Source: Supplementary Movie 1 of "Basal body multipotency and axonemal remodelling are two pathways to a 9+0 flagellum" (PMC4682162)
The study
Leishmania has two life cycle stages, the promastigote (in the sandfly) and the amastigote (inside mammalian macrophages), whose flagella differ in length and internal structure. The authors follow flagellum length, structure and protein composition as promastigotes are made to differentiate in vitro.

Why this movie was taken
It is the live macrophage infection model. Mouse bone marrow-derived macrophages were mixed with stationary phase promastigotes (target 3 per macrophage) at 34 °C, 5% CO2. The parasites express SMP1::eGFP, a marker of the flagellar membrane. Macrophages were pre-loaded for 18 h with rhodamine-dextran, which fills their endocytic system; dextran entering a parasite's cytoplasm indicates that the parasite has died. Confocal time-lapse, four panels: eGFP (top left), phase contrast (top right), dextran (bottom left), overlay with eGFP green and dextran magenta (bottom right). Images were captured every 5 min; the printed clock runs from 0 h 0 m to 12 h 30 m. Scale bar 10 µm.

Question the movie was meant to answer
What happens to the flagellum of a promastigote, and to the parasite itself, in the hours after a macrophage takes it up?

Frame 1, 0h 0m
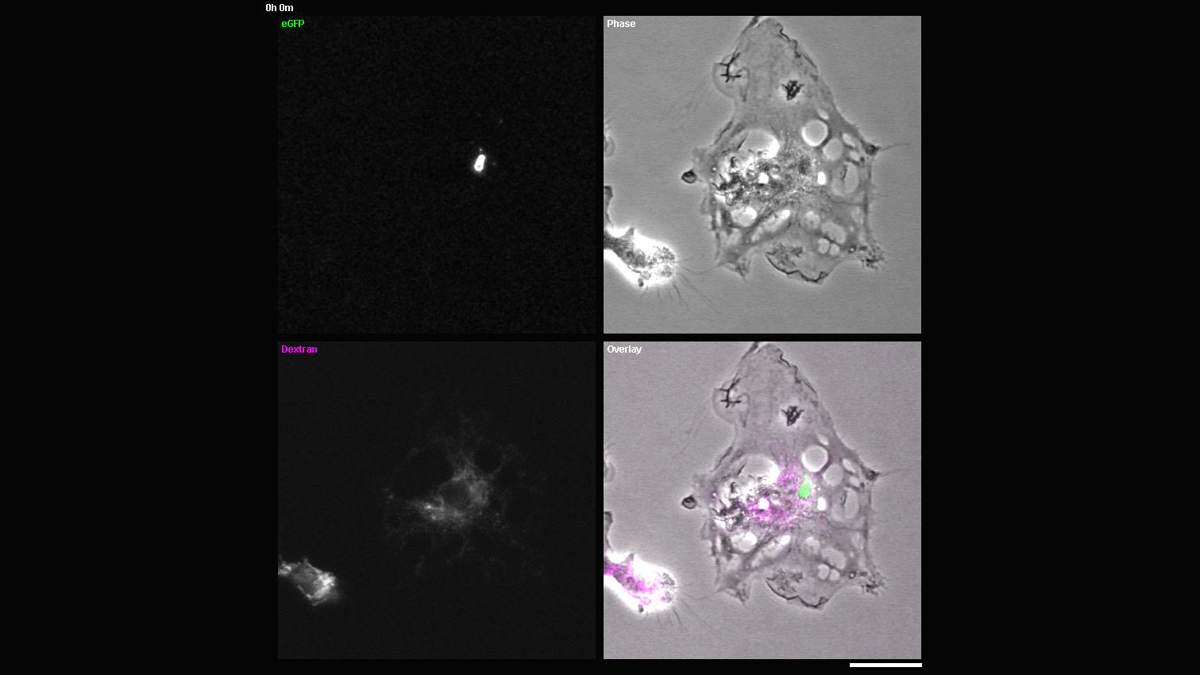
A mouse macrophage and the *Leishmania* it takes up are the two parts of this system. The promastigote normally swims with one long flagellum; once engulfed, it is enclosed in a phagosome that fuses with late endosomes and lysosomes to become the parasitophorous vacuole. In other work, parasites surviving there become amastigotes, round cells with a short, immotile flagellum. The movie asks how the long flagellum is lost or remodelled, and whether the parasite survives. SMP1::eGFP reports flagellar membrane, while dextran marks the host's endocytic system and would enter the parasite's cytoplasm if it died.

The central macrophage is well spread and active, with phase-dark folds that are probably membrane ruffles. Its large clear vacuoles exclude dextran, so they are probably recent macropinosomes not yet fused with the loaded compartments, which form a network around the cell centre. One compact SMP1 signal, about 2 µm long, lies beside that network, probably in a parasite already taken up, although one plane cannot exclude a parasite on the surface. No long flagellum extends from it: the flagellum may already be short, coiled or out of focus, or the protein may have been redistributed. Dextran does not clearly fill this parasite, but the surrounding signal leaves its viability unresolved.

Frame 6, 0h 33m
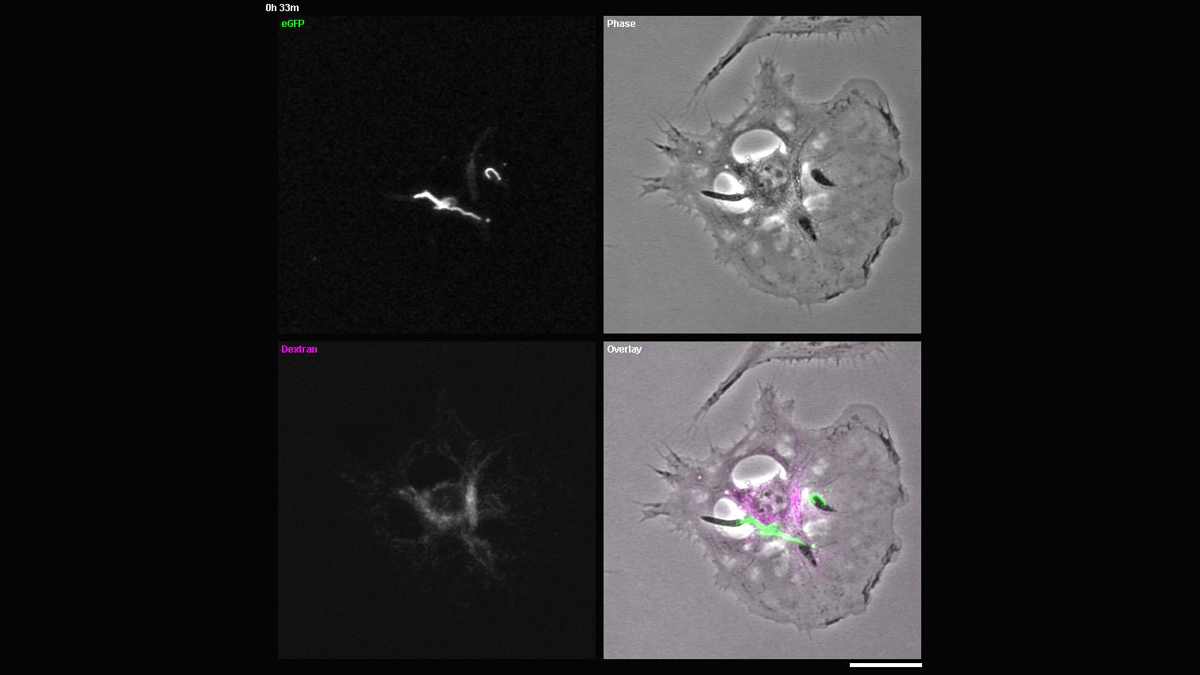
The macrophage is taking up promastigotes, while one parasite already inside it is probably dying. The compact SMP1 signal at 0 h was probably that parasite's flagellum tilted out of plane, since a straight one of about 6.5 µm lay there at 6 min. Its SMP1 weakens from 13 min and is nearly gone by 33 min, as diffuse SMP1 and a dextran streak appear over its body. Lysosomal contents entering through a failed membrane would explain this, with acid quenching of eGFP perhaps adding to the fading.

By 13 min two more parasites lay at the ruffling margin. By 19 min both were phase-dark bodies that appeared to be inside, one against a phase-bright vacuole, and they then shifted toward the nucleus, probably carried along microtubules, though their own flagellar beating could contribute. Dextran outlined the lower one at 19 and 26 min without filling it, suggesting that loaded late endosomes or lysosomes had begun fusing with its vacuole and that its membrane was intact.

A fourth body now crosses a clear vacuole on the other side of the nucleus; its entry was not captured. SMP1 marks a continuous line of about 11 µm between it and the lower newcomer, probably two overlapping flagella. The remaining parasite's flagellum is curled, with no clear shortening.

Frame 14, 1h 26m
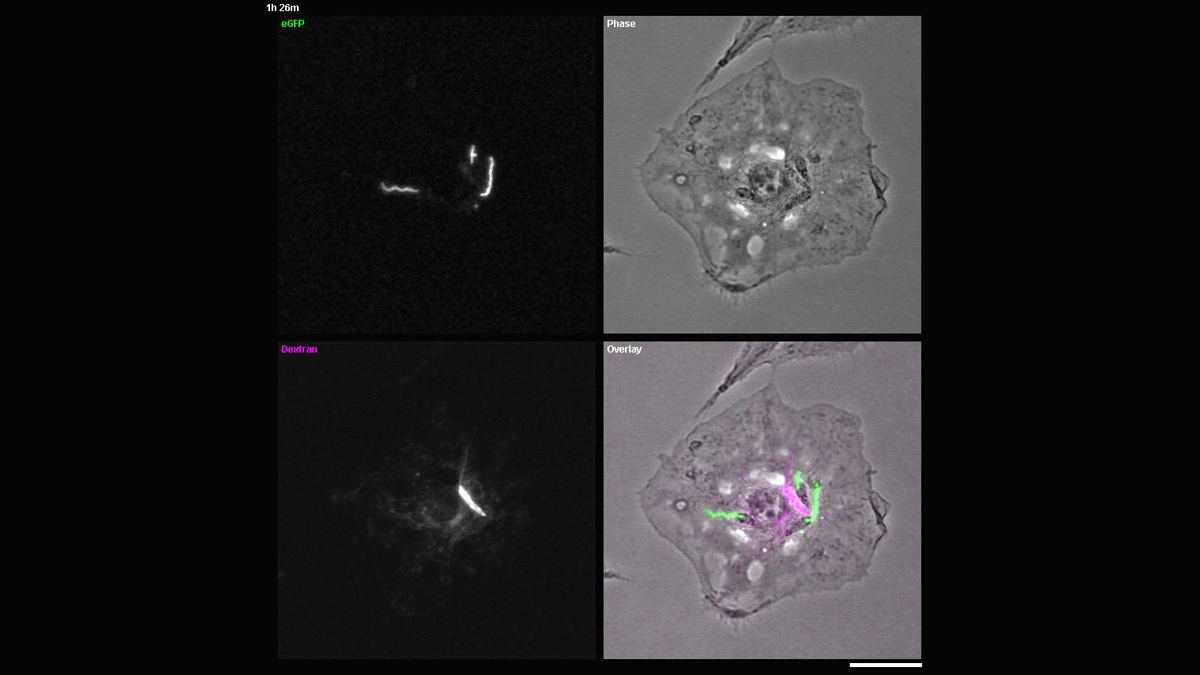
The first parasite to be seen inside this macrophage is dead by the dextran test, while the three others still exclude dextran and keep their flagella. By 39 min dextran fills its body as a sharp spindle 5–6 µm long beside the nucleus, and the filling stays bright through 1 h 26 min. A thinner dextran line runs from its tip along the course its SMP1-labelled flagellum had at 26–33 min, so the dead flagellum, or the vacuole sleeve around it, probably took up dextran too. Only faint SMP1 remains over the body.

The 11 µm SMP1 line proves to be two flagella: they cross at 39 min, and by 52 min both point away from the nucleus, their bodies close to it. The parasites either reversed or, flagella leading, slid past each other. In other work on *Leishmania*, flagella of engulfed promastigotes also turn toward the host periphery. These two remain about 5–6 µm long; the third shows only about 3 µm, but coiling or tilt could explain this. A separate SMP1 speck also persists beside the parasites, possibly a shed piece of flagellar membrane.

The clear vacuoles shrink, probably as macropinosomes lose fluid and membrane.

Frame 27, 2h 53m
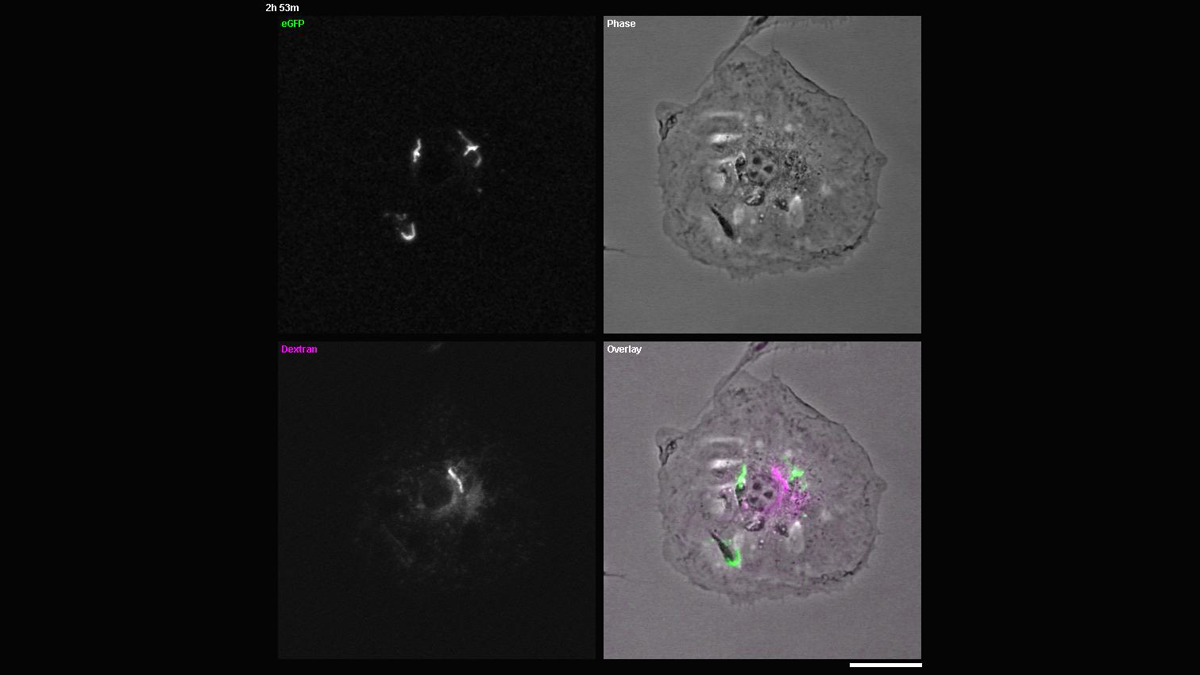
The macrophage takes in another promastigote, while an older parasite's flagellum steadily shortens beside the nucleus. At 2 h 33 min the newcomer lies across the macrophage's edge, its tapered posterior end pointing inward and its coiled flagellum at or just beyond the margin, so it probably enters posterior first. At 2 h 40 min it lies inside the outline of the macrophage, and by 2 h 53 min it is about 5 µm nearer the nucleus. Its phase-dark body excludes dextran, and SMP1 still curves around its blunt anterior end, so the flagellum is probably folded back within a tight vacuole.

By 1 h 52 min one older flagellum had swung from pointing outward to lying beside the nucleus, so the outward orientation noted earlier did not last. Its SMP1 line falls steadily from about 5.5 µm to about 3 µm over the whole interval, which favours shortening over chance tilt. The pair opposite forms an irregular, branched signal of overlapping or bending flagella. At 2 h 53 min the flagellum of its lower member suddenly dims as dextran haze gathers near its body, possibly the first sign of another death.

The dextran rod becomes thinner and shorter, consistent with a dead parasite being digested, but tilt or focus could contribute. Large clear vacuoles return, so macropinocytosis probably continues.

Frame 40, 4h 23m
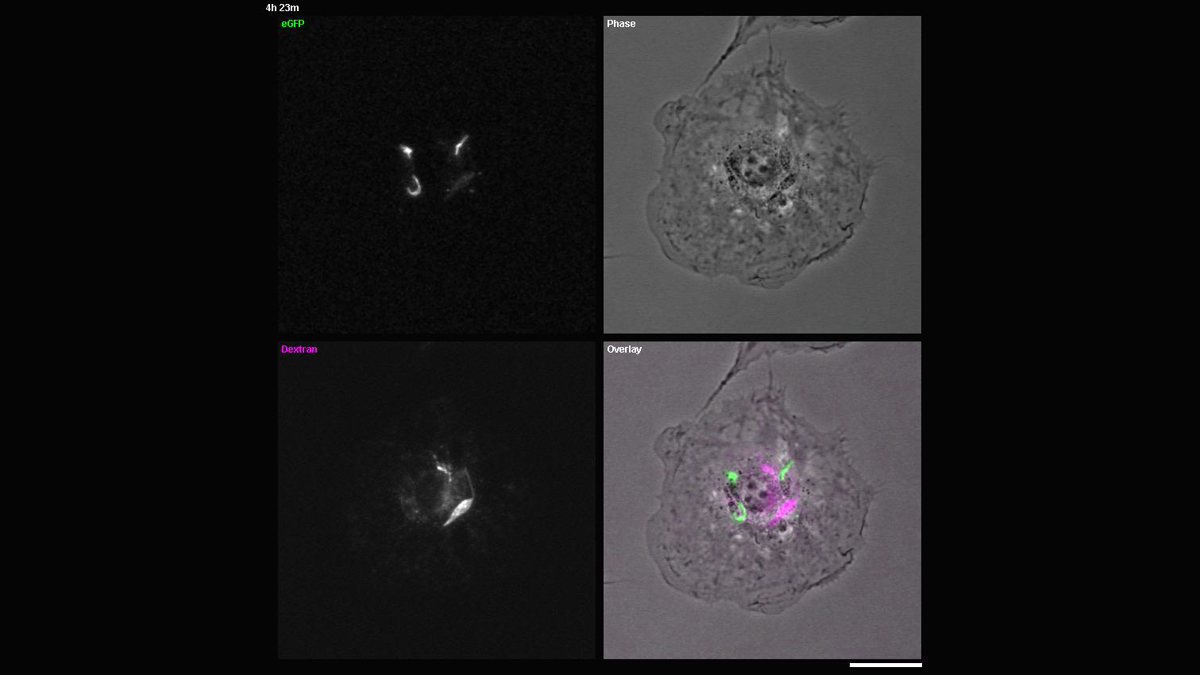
A second parasite probably dies: the lower one of the overlapping pair appears to lose its membrane barrier and take up dextran from its vacuole. Dextran forms a faint body-shaped patch over it by 3 h 0 min, becomes a clear spindle by 3 h 28 min, and brightens further until about 4 h. Its SMP1-labelled flagellum fades over the same time to an arc at 3 h 21 min and a trace by 3 h 34 min, leaving diffuse SMP1 over the body. Its flagellar membrane is probably breaking down, though eGFP could also be quenched by acid. A thin dextran line from its tip follows the course of that fading arc, so it is probably the dead flagellum or the vacuole sleeve around it.

Its neighbour still has a distinct SMP1-labelled flagellum of about 3 µm and a phase-dark, dextran-free body. On the other side of the nucleus, the older flagellum now looks about 2 µm long, consistent with further shortening, although tilt remains possible.

Dextran outlines the newcomer's body at 3 h 0 min to 3 h 14 min without filling it, so its vacuole has probably fused with loaded lysosomes. It reaches the nucleus by 3 h 55 min and stays there, alive by the dextran test and with its flagellum hooked. The first dextran rod becomes fragmented, supporting digestion.

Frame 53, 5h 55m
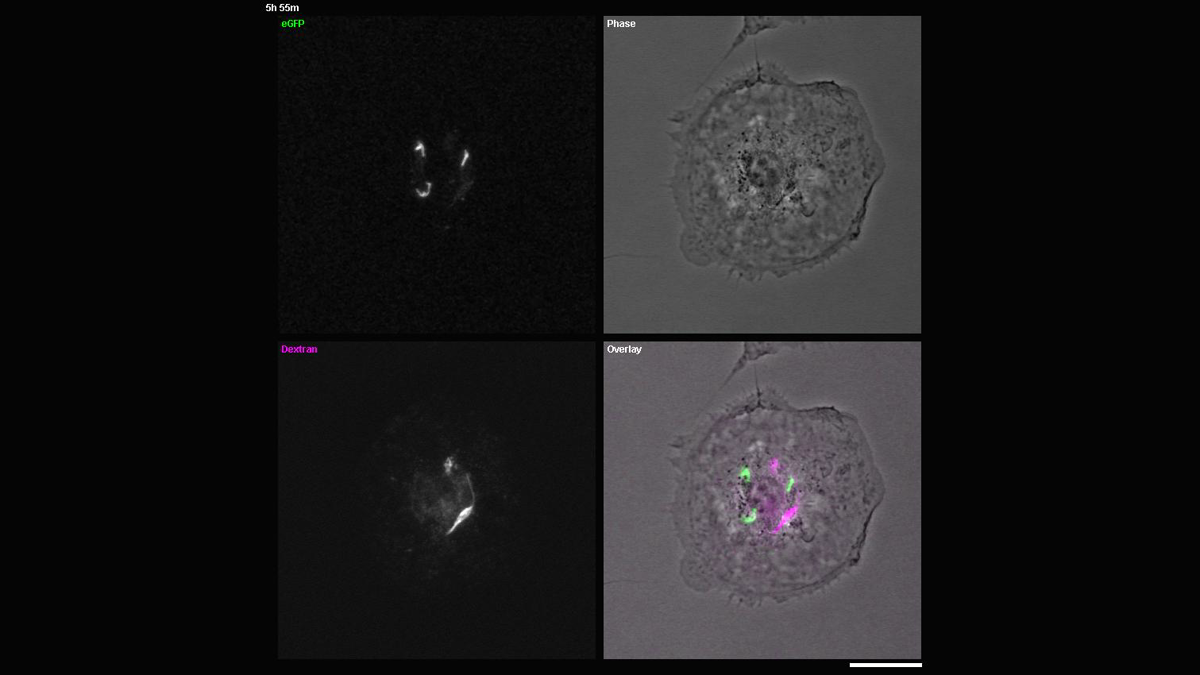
The infection has settled into a slow phase: three parasites still survive by the dextran test, while the two dead ones are probably being digested. The first dextran-filled rod, already fragmented, collapses into a compact, spotted clump, as expected if its cell body is breaking down. The second keeps its spindle shape but narrows, with only faint SMP1 left over it. The dextran line from its tip persists, so the remains of the flagellum or the vacuole around them outlast the flagellar SMP1.

The newcomer's flagellum opens from a hook into a long curve at 4 h 30 min and again at 4 h 51 min, then curls up, so it remains flexible; beating or passive bending could do this. When open it measures about 7.5 µm along its length, so it has not obviously shortened more than two hours after entry, and the 3–4 µm traced when hooked reflects folding. The other two vary around 2–3 µm with no clear trend. The older one is now visibly bent, so folding makes it look a little shorter than it is.

The macrophage remains active: large dextran-free vacuoles, probably macropinosomes, appear in different sectors between 4 h 58 min and 5 h 41 min and are gone by 5 h 55 min.

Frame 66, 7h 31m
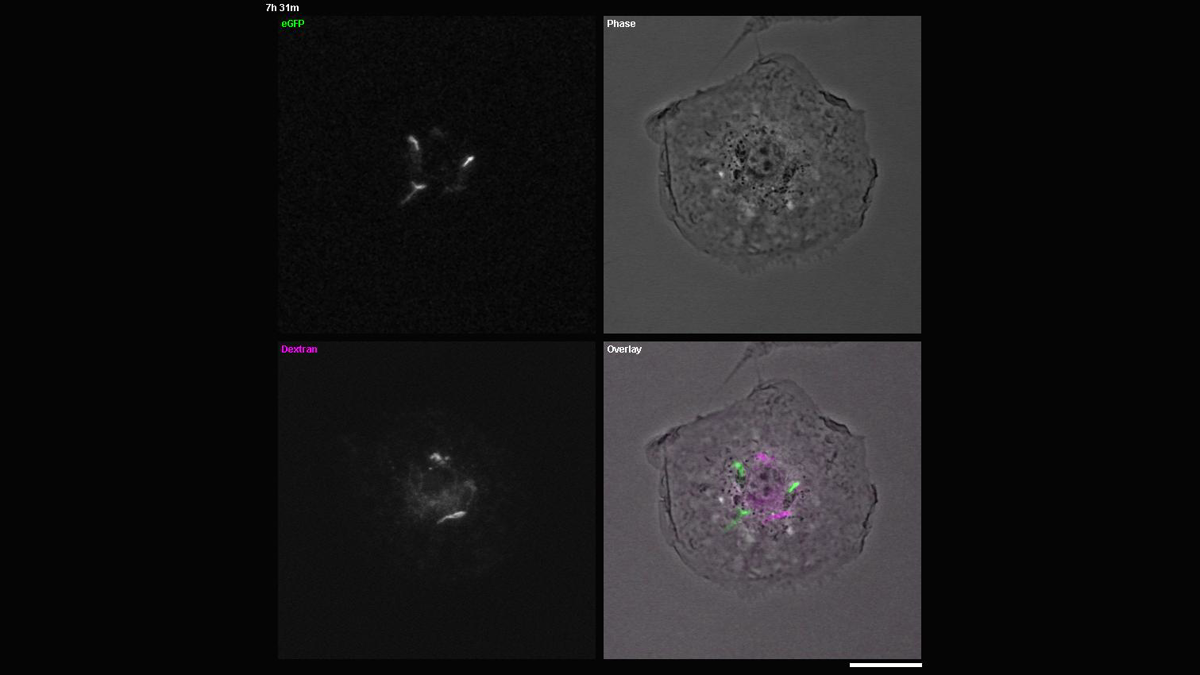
The three surviving parasites hold on beside the nucleus while the macrophage goes on breaking down the two dead ones. The second dead body turns as its dextran-filled spindle loses about a quarter of its length and dims. Digestion fits, though tilt or focus could contribute. The dextran line from its tip fades after about 7 h, probably as the remains of its flagellum collapse. The first remnant stays broken into spots.

The newcomer's flagellum is folded for most of this period but opens repeatedly. At 6 h 2 min a hook with a straight arm adds up to about 7.5 µm, so it is still about as long as in the previous hours. By 7 h 24 min to 7 h 31 min SMP1 forms a Y with a fainter arm of about 3 µm pointing toward the cell margin. The arm was absent at 7 h 16 min, too fast for new flagellum assembly, so the flagellum unfolded or moved. At about 5 µm overall it is shorter than at 6 h 2 min, which may be the start of shortening, although part could lie out of plane. The other two flagella swing or bend but remain about 2–3 µm, and their phase-dark bodies still exclude dextran.

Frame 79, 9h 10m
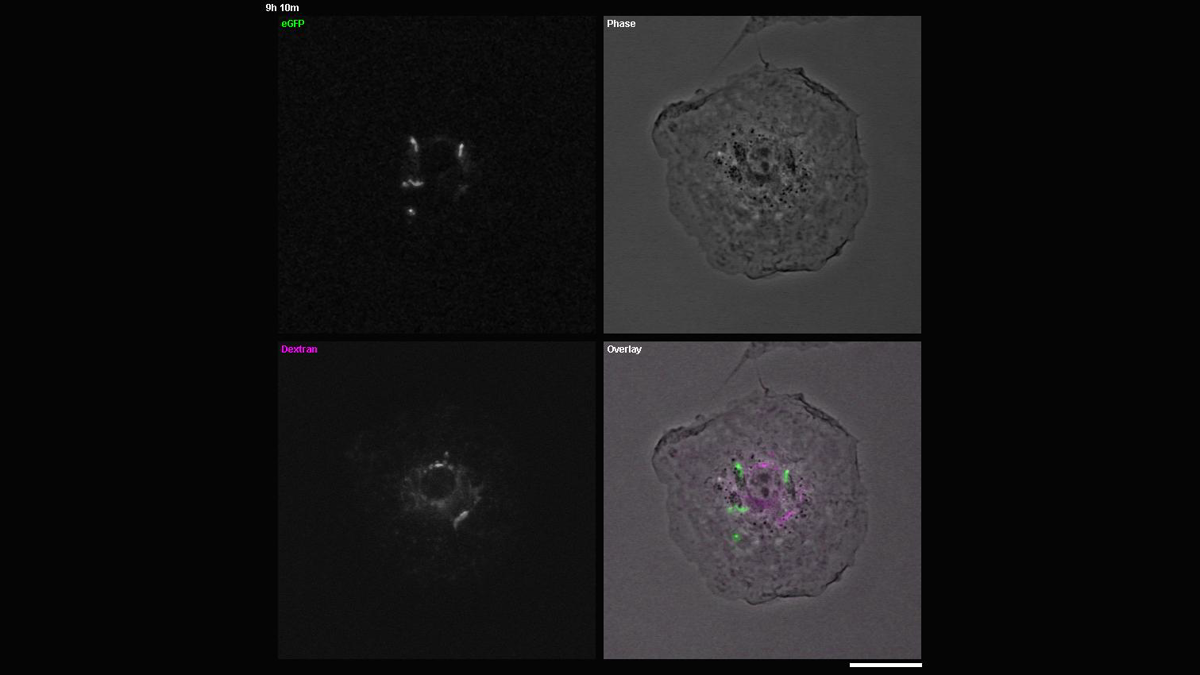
The macrophage keeps digesting its two dead parasites while the three survivors persist, and it has probably taken up a separate SMP1-positive particle. At 8 h 32 min a compact particle lies in the medium several micrometres beyond the macrophage's edge, with no parasite body visible beside it. At 8 h 40 min a particle of similar size and brightness, about 1 µm across, lies about 6 µm inside the margin, moves about 2 µm toward the nucleus by 8 h 55 min, then stalls and dims. Uptake followed by inward endosomal transport would explain this, making flagellar membrane or a flagellum fragment shed outside a reasonable guess. Large clear vacuoles open next to it at 8 h 48 min, so macropinocytosis could have carried it in. A very faint SMP1 spot was already in that part of the cytoplasm at 8 h 24 to 8 h 32 min, so a particle coming into focus cannot be excluded.

The newcomer's extended arm has nearly gone by 7 h 46 min; its SMP1 line is about 4 µm at 7 h 54 min and later a beaded zigzag about 3 µm across. Shortening, folding or membrane breakdown could cause this. The other two flagella remain about 2 µm long, one swinging to lie alongside the nucleus, and both bodies still exclude dextran.

The second dead spindle turns and shortens further, while the first remnant flattens into a thin arc against the nucleus, supporting continued digestion.

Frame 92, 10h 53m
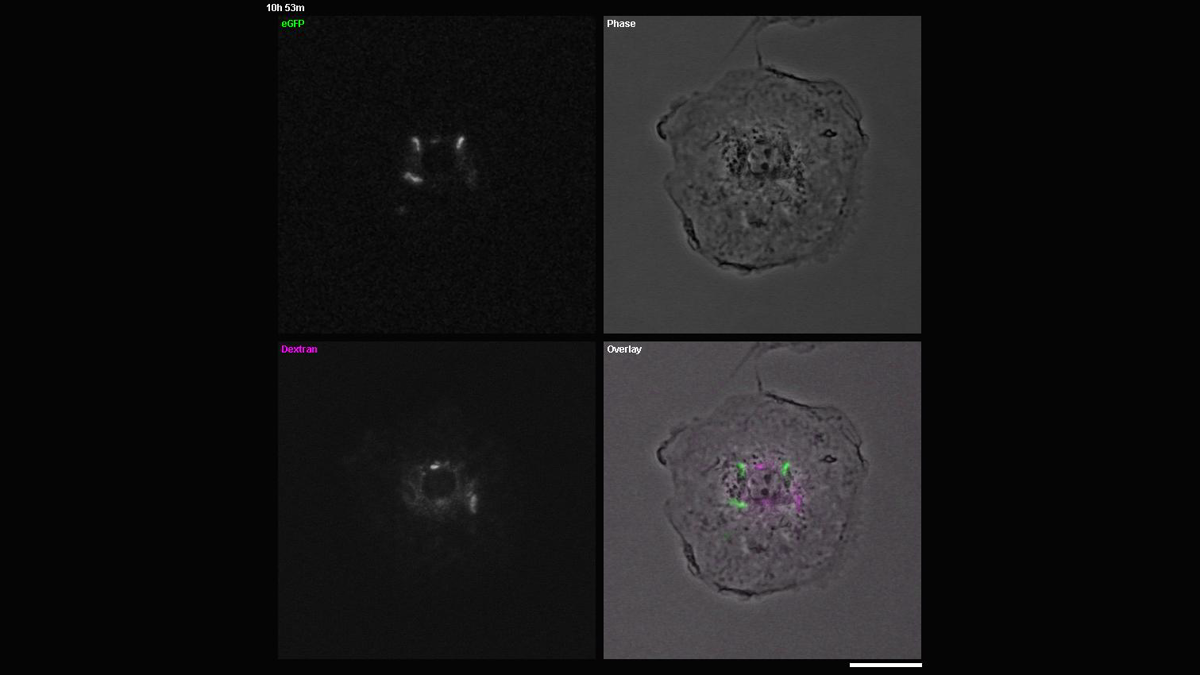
The three surviving parasites keep short flagella beside the nucleus, and the macrophage continues to process the two dead ones. The newcomer's beaded SMP1 zigzag, with a small side spot still separate at 10 h 5 min, resolves into one continuous, slightly bent line of about 2.5 µm. A folded tip would explain the side spot rejoining the line better than membrane breakdown. At no point in this interval does the flagellum open out to the 5 µm seen at 7 h 31 min, let alone the 7.5 µm of 6 h 2 min, so real shortening is now likely, though a single plane cannot exclude tilt. The other two flagella stay near 2 µm, and all three phase-dark bodies still exclude dextran.

The first dead remnant draws in from an arc to a compact dextran spot, with faint overlapping SMP1 that is probably residual membrane. The second swings upright and moves about 3 µm along the nuclear edge without clearly shrinking further, probably carried with its vacuole.

The separate SMP1 particle fades steadily where it stalled, drifting only about 1 µm. Degradation or acid quenching of eGFP in an endosome would fit, as would focus loss or bleaching.

